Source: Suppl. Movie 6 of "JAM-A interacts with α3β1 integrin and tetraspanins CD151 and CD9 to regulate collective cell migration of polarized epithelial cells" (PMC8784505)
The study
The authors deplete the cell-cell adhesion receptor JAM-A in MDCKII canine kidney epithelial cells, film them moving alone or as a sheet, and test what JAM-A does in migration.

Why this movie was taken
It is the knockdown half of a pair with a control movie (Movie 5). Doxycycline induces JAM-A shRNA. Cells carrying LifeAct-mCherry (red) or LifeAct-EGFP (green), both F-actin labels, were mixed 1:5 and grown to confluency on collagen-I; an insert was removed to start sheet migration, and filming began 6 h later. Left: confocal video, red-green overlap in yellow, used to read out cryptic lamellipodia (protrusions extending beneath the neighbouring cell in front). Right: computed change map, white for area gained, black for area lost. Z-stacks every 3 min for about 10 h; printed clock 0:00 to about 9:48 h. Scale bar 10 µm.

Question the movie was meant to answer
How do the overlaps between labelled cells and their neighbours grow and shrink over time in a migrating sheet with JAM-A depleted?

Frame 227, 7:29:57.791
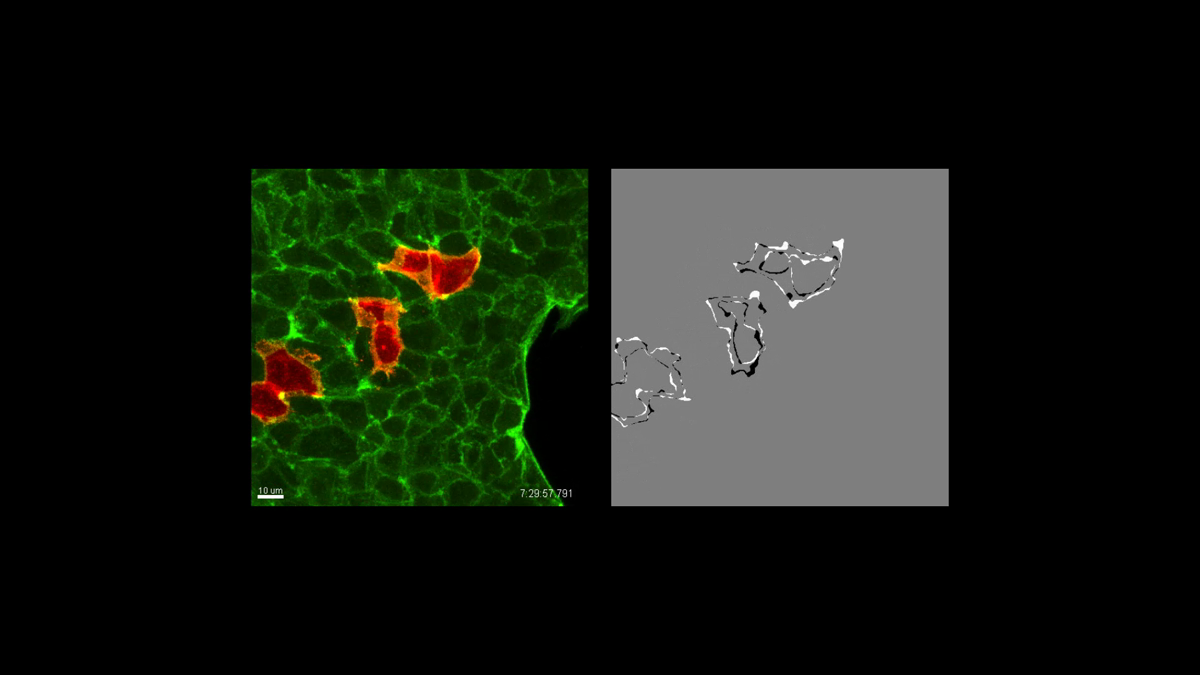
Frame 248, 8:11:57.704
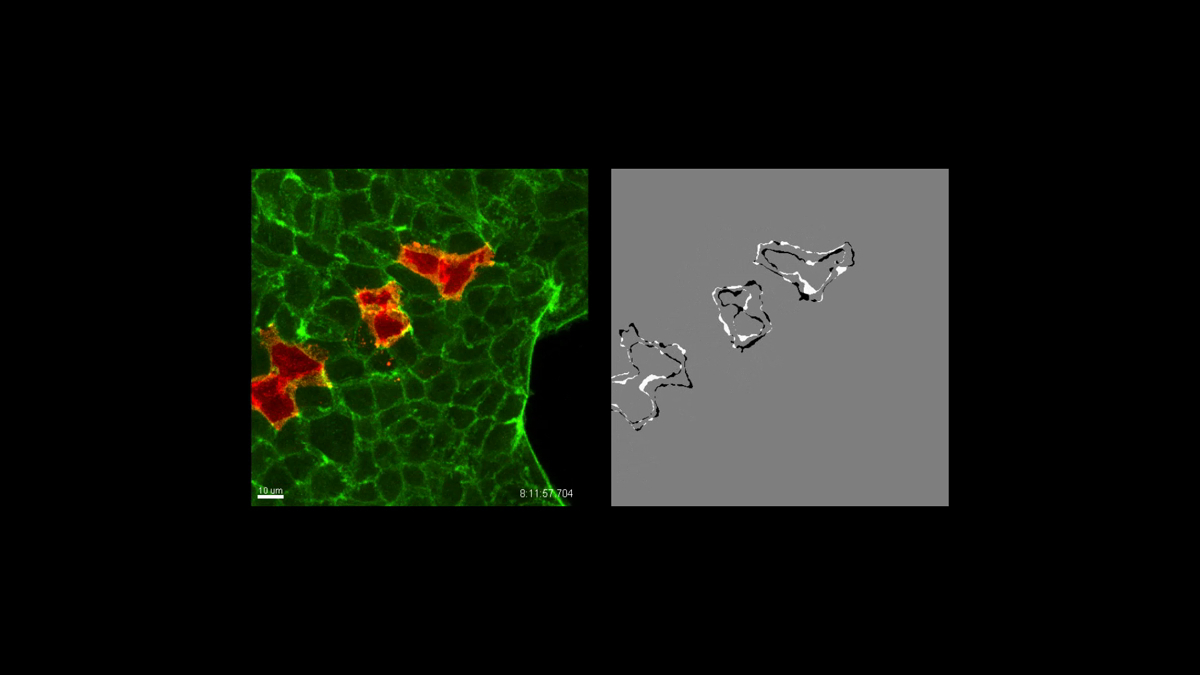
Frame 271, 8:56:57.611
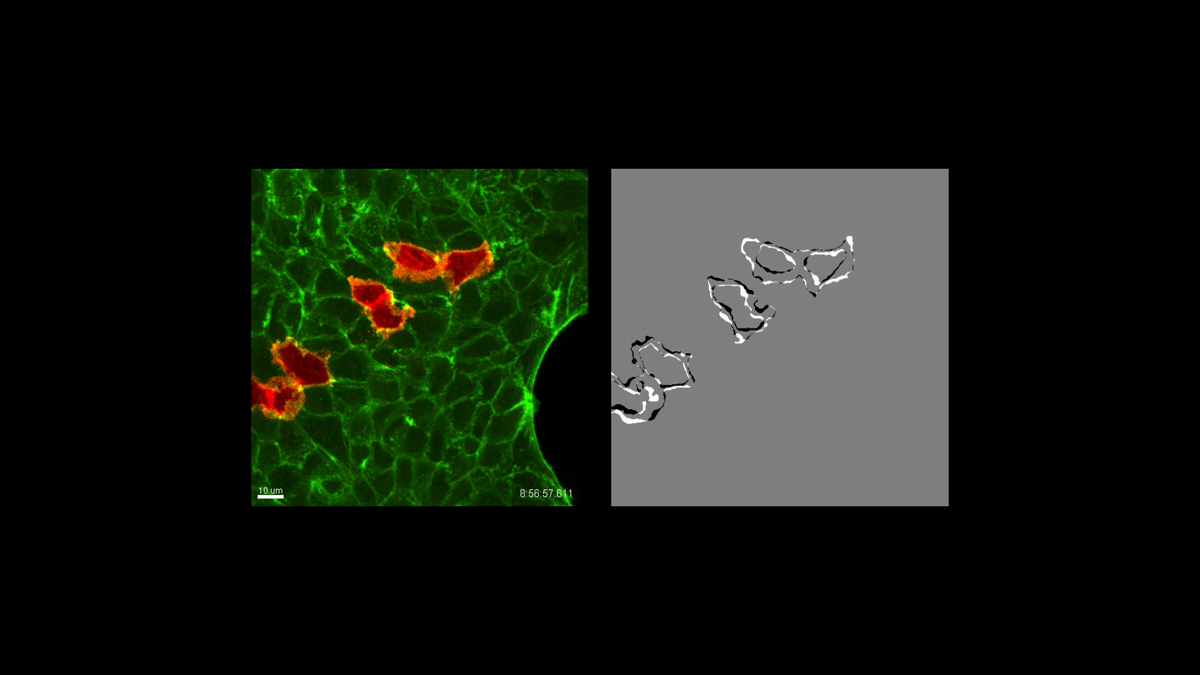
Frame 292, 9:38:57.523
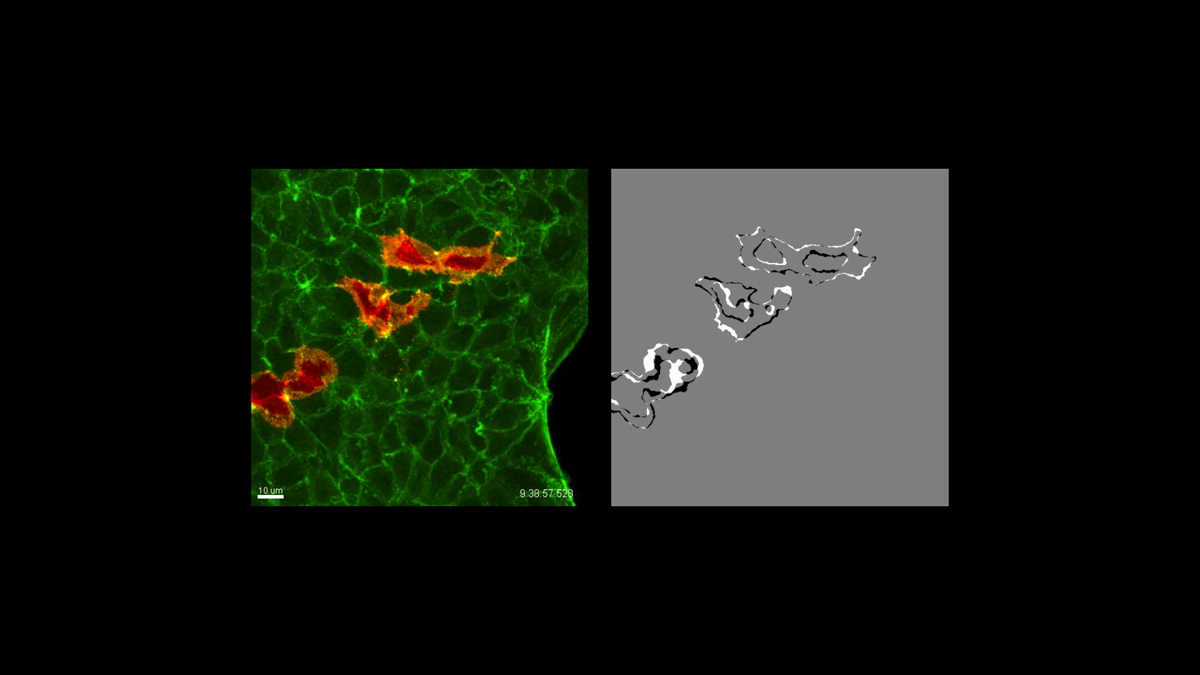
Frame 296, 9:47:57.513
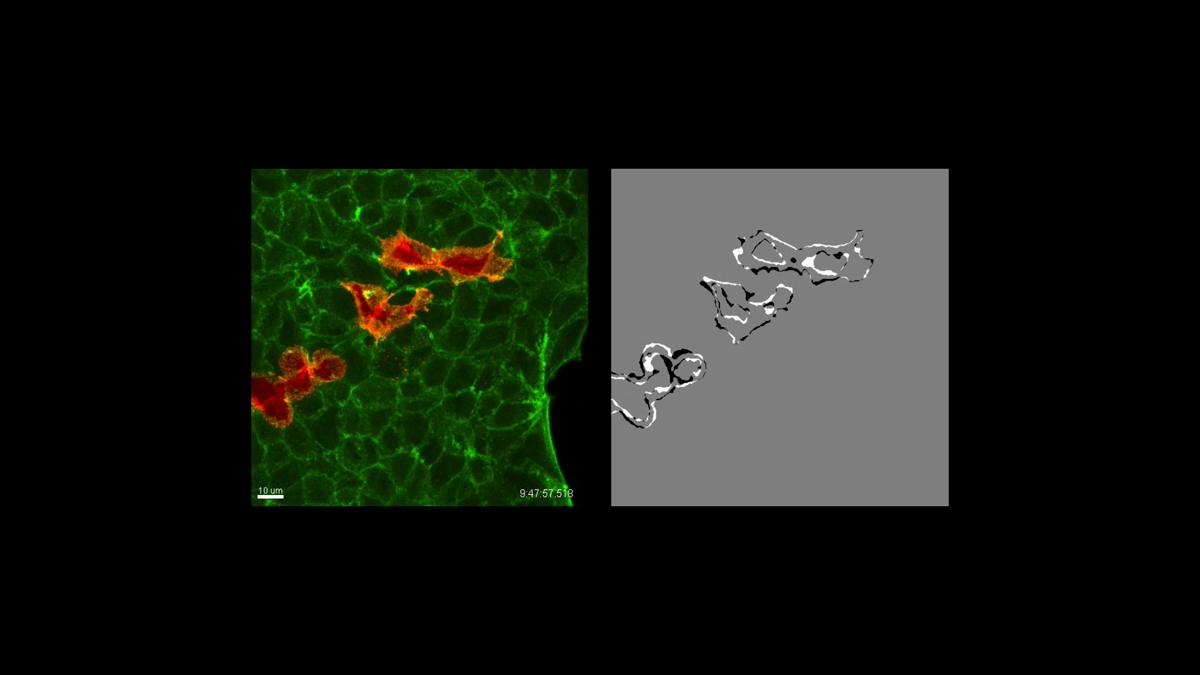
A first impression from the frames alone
MCherry specks left by a labelled cell seem to disperse into puncta within the footprint of EGFP neighbours. Seen: a large mCherry speck lies behind the retracting daughter at about 8:12 to 8:20. By 8:39 it is no longer prominent. From then to the end, many smaller mCherry puncta are scattered over an area about one cell wide, inside the outlines of EGFP cells. Similar specks trail the compact cell in the first two hours and lie near the daughters around 4:45 to 6:09. Inference: retraction fragments, migrasome-like bodies or torn junctional membrane may be taken up and broken down by neighbours, so contact between cells may leave material behind as well as causing transient overlap. mCherry tolerates acidic compartments better than EGFP, so uptake would be visible mainly in this direction. The notes call the specks shed membrane but do not consider their fate. The puncta could instead lie on the collagen beneath the neighbours.

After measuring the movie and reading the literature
Cells in a moving sheet carry neighbours' material
In two of six films of migrating kidney-cell sheets (one with and one without JAM-A loss), and perhaps a third, small red specks lie inside the outlines of some green-labelled cells and tend to move with them, but the specks were there from the start, so the claim that one large late speck breaks up into many is not supported.

The tests that would settle this, depth in the z-stack and a lysosome marker, cannot be run on these files. The test of dispersal came out against the claim.

The first reader saw red specks behind a retracting mCherry cell and suggested that a large one breaks up into puncta inside EGFP neighbours. The puncta are real. With green bleed removed they lie inside the outlines of a few EGFP cells, are clustered and outnumber negative peaks (25.2 vs 6.6 per frame). But they are there at frame 3 and throughout. Local counts are 17-30 before the bright speck disappears and 15-26 afterwards, and summed signal falls.

Are they fixed to the collagen? Predicting bright spots from the motion of the green sheet did better than leaving them in place over 15 unique frames: 0.157 vs 0.054 here (579 spot-frames) and 0.237 vs 0.119 in Movie 5 (2899), with random controls about 0.06. At short lags in this movie the two hardly differ (0.142 vs 0.121 at lag 6), static in Movie 5 is above random, and most spots are matched by neither. So some puncta travel with cells, in 2 of 2 movies tested; a fixed fraction is not excluded.

Puncta are clear in 3 of 6 movies: this one, Movie 4 (knockdown) and Movie 5 (control, the strongest). Movies 3 and 7 show a few early and Movie 8 almost none. Nothing ties them to JAM-A loss. In Movie 5 a loaded patch of green cells keeps its puncta after the nearby red cell has moved away.

One event may be uptake in progress. A speck is seen at the border of the red daughter in frames 239-242, lies centrally in an EGFP profile from 243 to 257, and is almost gone by 260. It may have been taken up and broken apart, or left the imaged depth.

The best reading is that red-cell material entered neighbours, mostly before filming, in about 78 h of shared culture. Donor, route and compartment are inferred. Weak co-expression of the red label remains open: diffuse red is slightly raised near puncta, though with no clear cortical label, and green in the puncta is what crosstalk gives.

The source text searched and Figs 3 and 6 do not mention or mark them. The kind is known: claudins cross between MDCK-II cells in vesicles bound for lysosomes (PMC5557494), and endothelial cells take in neighbours' junctions with cytosolic EGFP (PMC3946293). What is left is a LifeAct label in a migrating sheet, a modest extension.

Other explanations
1. Retraction fragments or migrasomes on the collagen (about 10% as main source). Against: static matching equals the random controls in this movie at lag 15 (0.054 vs 0.057-0.061). For: static exceeds random in Movie 5 (0.119 vs 0.06), and at lags 3-6 here nearly equals flow, so a fixed fraction is possible. Uptake of such fragments later is not excluded.
2. Engulfed apoptotic red cell or debris before filming (about 35%, a sub-route of the favoured reading): fits heavy load in a few cells early in Movie 5; 0 such meals seen.
3. EGFP cells weakly co-expressing LifeAct-mCherry that collects in lysosomes (about 18%). For: red near puncta is raised in interior (+2.4 here, +4.0 Movie 5). Against: the rise at bright cortex is no clearly larger (+2.2, +5.0), so there is no clear cortical label. Not excluded.
4. Noise, bleed-through, compression: rejected by persistence, clustering and negative-peak counts in this movie. In Movie 5 negative peaks are high too (29.7 vs 64.0), so its weak spots are less secure than its bright ones; in Movies 3, 7 and 8 totals do not exceed them clearly.
5. Speck loss as breakdown, or leaving the imaged depth: cannot tell; red and green fall together.
6. EGFP quenching: not testable; green in spots (88 vs 61 ring) is what crosstalk would give (72/185 in red cores).

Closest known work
Nearest, PMC5557494 (opened): claudins cross-over endocytosed between co-cultured MDCK-II cells in double-membrane vesicles and degraded in lysosomes; acid-sensitive YFP is seen less. Same cell line and mixed-label design. What is left as new: a LifeAct (F-actin) label as the apparent cargo, and carriage in a migrating sheet over hours.
PMC3946293 (opened): VE-cadherin trans-endocytosis in endothelial co-culture carries catenins and cytosolic EGFP, needs Rac1 and actomyosin, and gives the same pH argument. So cytosolic cargo is not new, only the cell type.
PMC8074074 (opened): membrane exchange (trogocytosis) between co-cultured MDCK cells, studied during influenza infection.
PMC6781437 (not opened, abstract): Gulp1 and Eph/ephrin trogocytosis in cell rearrangement.
PMC9023195 and PMC9817827 (not opened, abstracts): migrasomes taken up by surrounding cells.

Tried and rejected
Dispersal of the speck: local counts do not rise. Purely substrate-fixed specks: flow test at long lags favours carriage, short lags do not decide. JAM-A dependence: the control Movie 5 has most, and with 6 movies no comparison is possible. EGFP quenching as evidence of acidity: crosstalk explains the green. A first optical-flow run gave no output, replaced by; the first crops missed most of the panel. Not run: motion test on Movies 3, 4, 7, 8; puncta count per segmented EGFP cell; reverse transfer (EGFP in red cells), which overlap with green neighbours would confound. Cannot be run on these files: z position, lysosome or membrane marker.

